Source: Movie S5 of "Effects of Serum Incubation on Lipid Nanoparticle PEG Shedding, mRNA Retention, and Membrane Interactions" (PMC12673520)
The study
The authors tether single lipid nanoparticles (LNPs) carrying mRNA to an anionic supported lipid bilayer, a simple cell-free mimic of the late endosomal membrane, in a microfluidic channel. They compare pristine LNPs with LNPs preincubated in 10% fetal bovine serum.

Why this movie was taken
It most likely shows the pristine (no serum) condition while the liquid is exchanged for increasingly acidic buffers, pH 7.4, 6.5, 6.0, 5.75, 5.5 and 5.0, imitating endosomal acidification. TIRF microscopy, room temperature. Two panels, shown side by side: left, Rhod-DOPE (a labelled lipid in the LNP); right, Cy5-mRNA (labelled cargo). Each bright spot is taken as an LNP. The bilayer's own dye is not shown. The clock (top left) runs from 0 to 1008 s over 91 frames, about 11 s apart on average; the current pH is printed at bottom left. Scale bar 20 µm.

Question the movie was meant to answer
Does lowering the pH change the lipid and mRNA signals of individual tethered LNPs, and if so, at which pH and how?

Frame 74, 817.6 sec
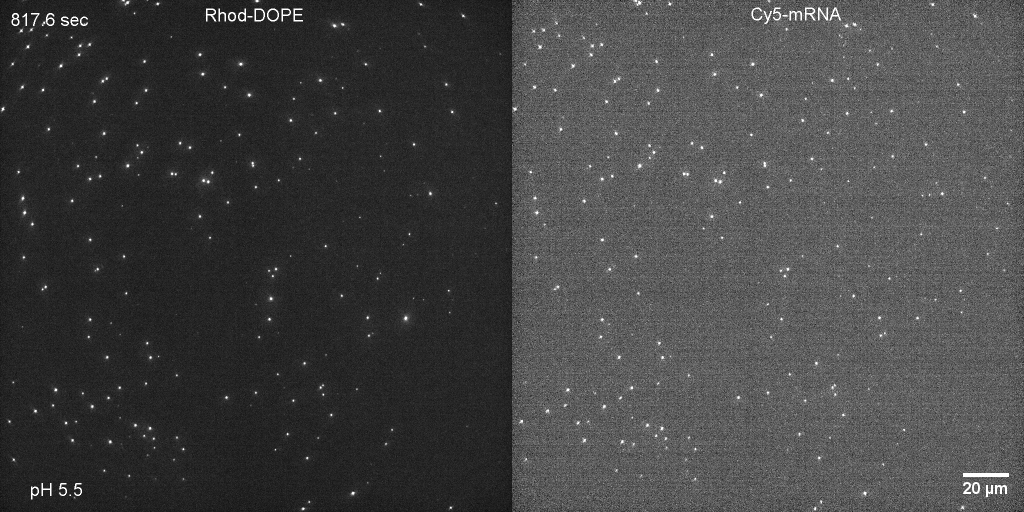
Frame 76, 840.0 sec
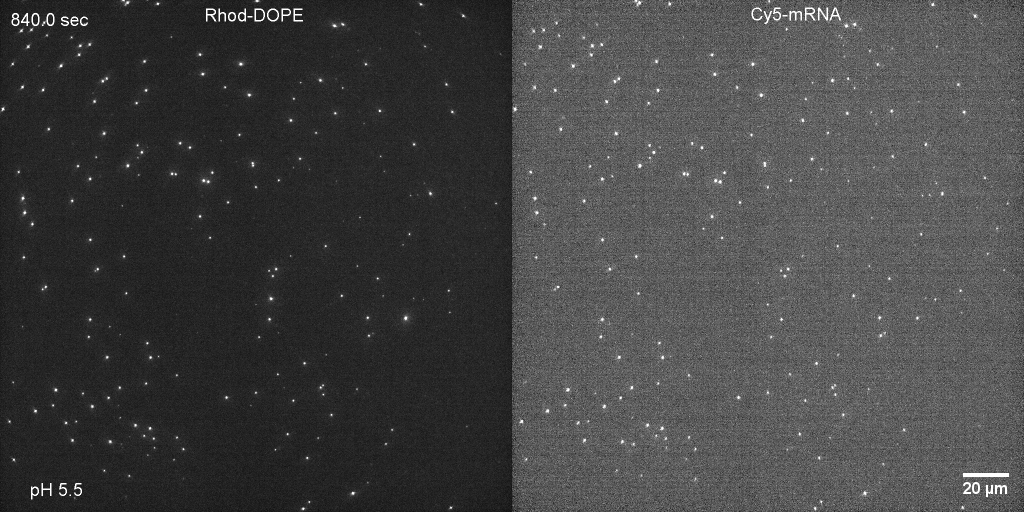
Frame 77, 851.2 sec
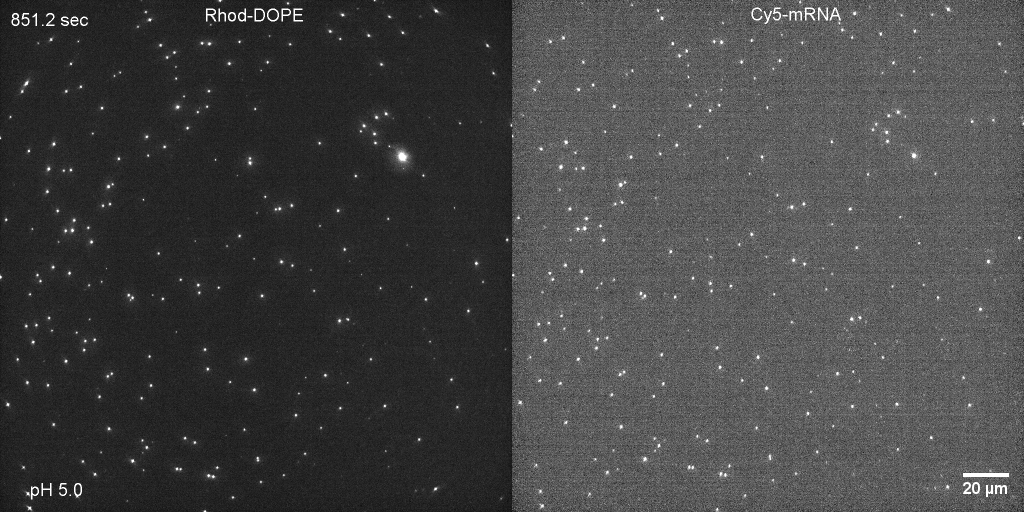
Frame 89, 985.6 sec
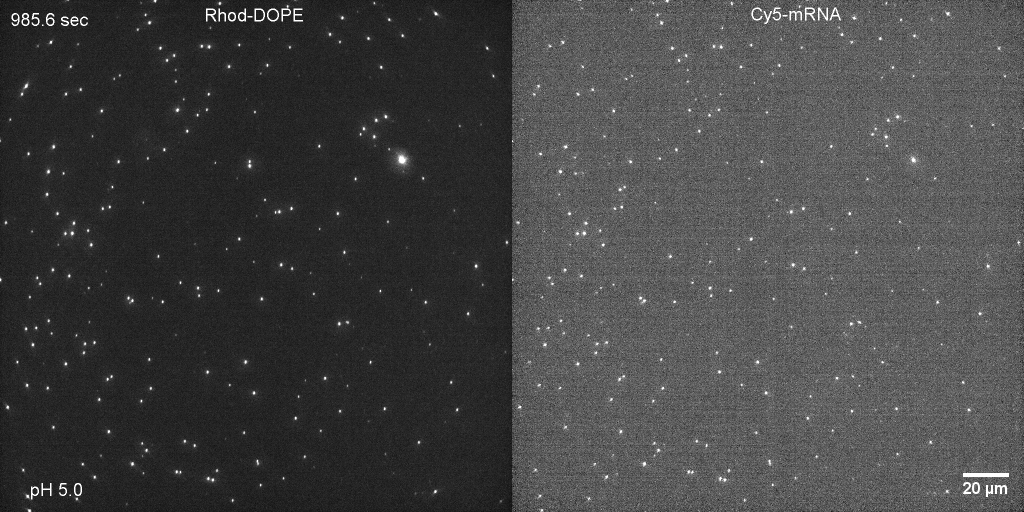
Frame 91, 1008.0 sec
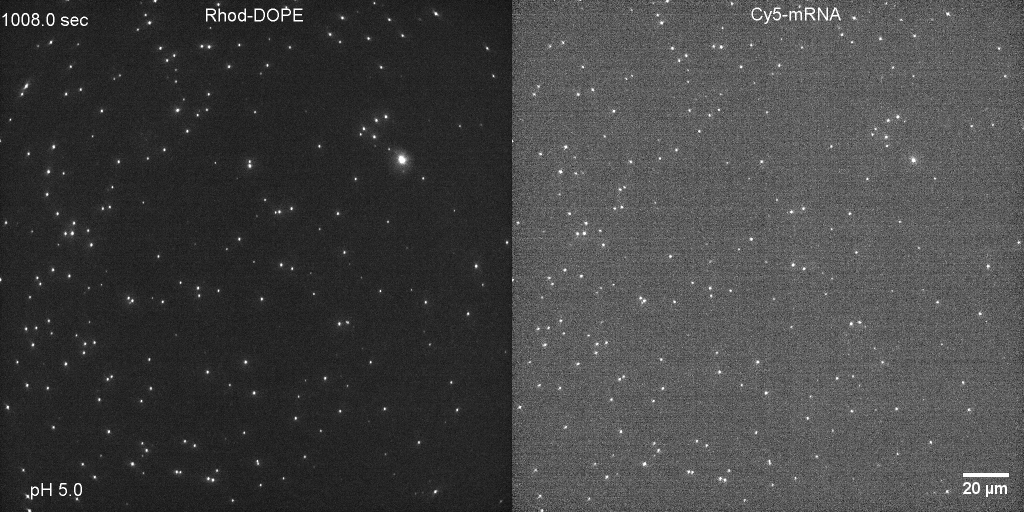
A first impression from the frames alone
Two kinetic classes of lipid patch: some disperse within one frame, others stay for a minute or more. Most rounded Rhod-DOPE patches that replace a compact LNP are gone by the next frame or two, as expected for lipid diluting into a fluid bilayer. A few stay at the site and only fade. The pH 5.0 patch is bright at 884.8 s and still faintly there about 100 s later. The pH 5.75 patch can be followed at one site from 604.8 s to about 650 s. The pH 6.0 patch widens only from about 3 to 6 µm. Simple diffusion of single lipids cannot give both classes in one membrane. Inferred alternatives are slow draining from a remnant through a narrow stalk, a flattened lipid film lying on the bilayer without merging, a charged-lipid domain with low mobility, or a local bilayer defect that confines the lipid. Only the first delivers lipid steadily to the membrane, so the class may decide what happens to the cargo.

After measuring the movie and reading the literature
Some nanoparticles spread their lipid slowly, after mRNA loss
In one movie, four mRNA-carrying lipid particles first lost mRNA signal (and, at two of them, visibly shed some lipid quickly), and one or two frames later spread their remaining lipid over the artificial membrane more than ten times more slowly than neighbouring particles did.

What speaks against generality first: the second fusion movie, S6, shows no slow patch that I accept, though its background is higher, and the decisive test, raw fast-frame data with the bilayer dye, cannot be run here.

When an mRNA nanoparticle fuses with the acidified bilayer, its labelled lipid should dilute within seconds. The reader saw that some patches linger. They do, but they spread rather than merely fade. At 4 sites in this movie the patch variance grows over 60-130 s, giving D of about 0.02-0.15 µm²/s. The best-measured fast particles in the same movie give 0.9-1.6 µm²/s, several with as much lipid; the group's earlier 20-fps study reports 2.6±0.9. Four sites do not prove two discrete classes.

Fixed-width bleaching fails because all four widen. Draining into a fluid bilayer predicts a broader and weaker patch than seen, in simulations with two time constants. Nevertheless the patch signal falls by more than the 7-12% seen on stable particles, so some lipid leaves or is lost. A local membrane defect is unlikely at two sites, where a fast cloud dispersed from the same point one or two frames before the slow patch; it is open at the others. A low-mobility lipid pool remains; its composition is untested.

Timing adds the more interesting part. At 4 of 4 slow sites the Cy5-mRNA signal fell before slow spreading started; the pH 5.0 case is one step of about 2.5 s.d. On stable particles, a comparable sustained Cy5 drop occurred once in 4,777 tests. Among 42 automatic losses, Cy5 led lipid in one, and on inspection that one was an unnoticed fourth slow site; 35 were simultaneous and 6 had Cy5 later. At least two of the 42 are sliding particles. The first step is not mRNA loss alone: the lipid core also dips, slightly at pH 5.0. The order suggests partial release followed by slow spreading, 11-22 s later; cause is inference.

The source paper describes rapid lipid loss with simultaneous mRNA reduction. Figures 4 and 5 and the supplement contain no patch or time-course analysis of this kind. The nearest precedent for slow single-particle spreading is cubosomes on PS-rich domains, where the membrane sets the speed. No frequency is claimed: detectors missed some sites and were confused by moving neighbours.

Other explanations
1. Slow draining from a remnant into the fluid bilayer (15%). For: totals fall; exponential profile fits as well as Gaussian. Against: simulated draining (D 1.0 and 2.6, tau 30 and 60 s) gives s² of 13-22 µm² at 27 s and 34-64 at 116 s, with only 4-42% of the lipid in the fitted patch; observed s² at pH 5.0 is 4-7 and about 19, with most signal in the patch. Other time constants were not simulated.
2. Local slow membrane or bilayer defect (10%). Against at 2 of 4 sites, where a fast cloud came from the same point. Not excluded at the other two; the bilayer dye is not shown.
3. Confined film bleaching at fixed width (under 5%). Against: all four widen.
4. Out-of-focus material (5%). Against: fixed centre, gradual widening, sharp neighbours.
5. One continuous distribution of D (15%; compatible with a low-mobility pool). For: n = 4, slow values span 0.02-0.15, many fast widths ill-determined. Against: no well-determined value found between about 0.15 and 0.9. The test that would decide, fast-frame raw data with D for every event, cannot be run here.
6. A second LNP fusing on top of the first gives the fast cloud: less likely now that it is seen at two sites, not excluded.

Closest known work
Nearest: PMC11363135 (opened; same group, 2024): same assay at 20 fps; Gaussian variance of Rhod-DOPE clouds gives D = 2.6±0.9 µm²/s for 32 LNPs (SLB 4.4); about 30% of Cy5 stays at the site. In the passages read, no slow class and no two-step order. Left as new: the slow class (4 particles) and its timing after a first release.
PMC9798854 (opened): stepwise LNP collapse as sudden intensity increases; no slow lipid patch in the passages read.
PMC6776645 (opened): cubosomes fuse "markedly slower" into DOPS-rich domains. Same: fast and slow single-particle spreading. Differs: other particle, and a visible membrane domain sets the speed.
PMC12673520 (source, opened).
Hemifusion and viral lipid-mixing papers came up in searches and were not opened; two-stage lipid mixing is a known idea there.

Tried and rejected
Early residual detectors missed slow patches or were swamped; not used for counts. The loose loss-plus-ring scan gave 38 slow-like hits at pH 6.5 and 21 at pH 7.4 from moving neighbours; not specific. The symmetric-ring scan re-found three sites but missed the fourth, so 4 is a minimum and no rate is claimed. (133,443), (373,46), (124,49) and (358,376) are moving LNPs. Fast cloud before the slow patch: not significant at (229,233), weak at (146,139). Rhod core half-times lag Cy5 by 1-3 frames at slow sites, but slow spreading itself delays them, so I compare Cy5 with spreading onset instead. My first draft said the lipid stays compact while mRNA leaves; withdrawn, because lipid dips or a fast cloud accompany the first step. Sharp-edged disc profile rejected.

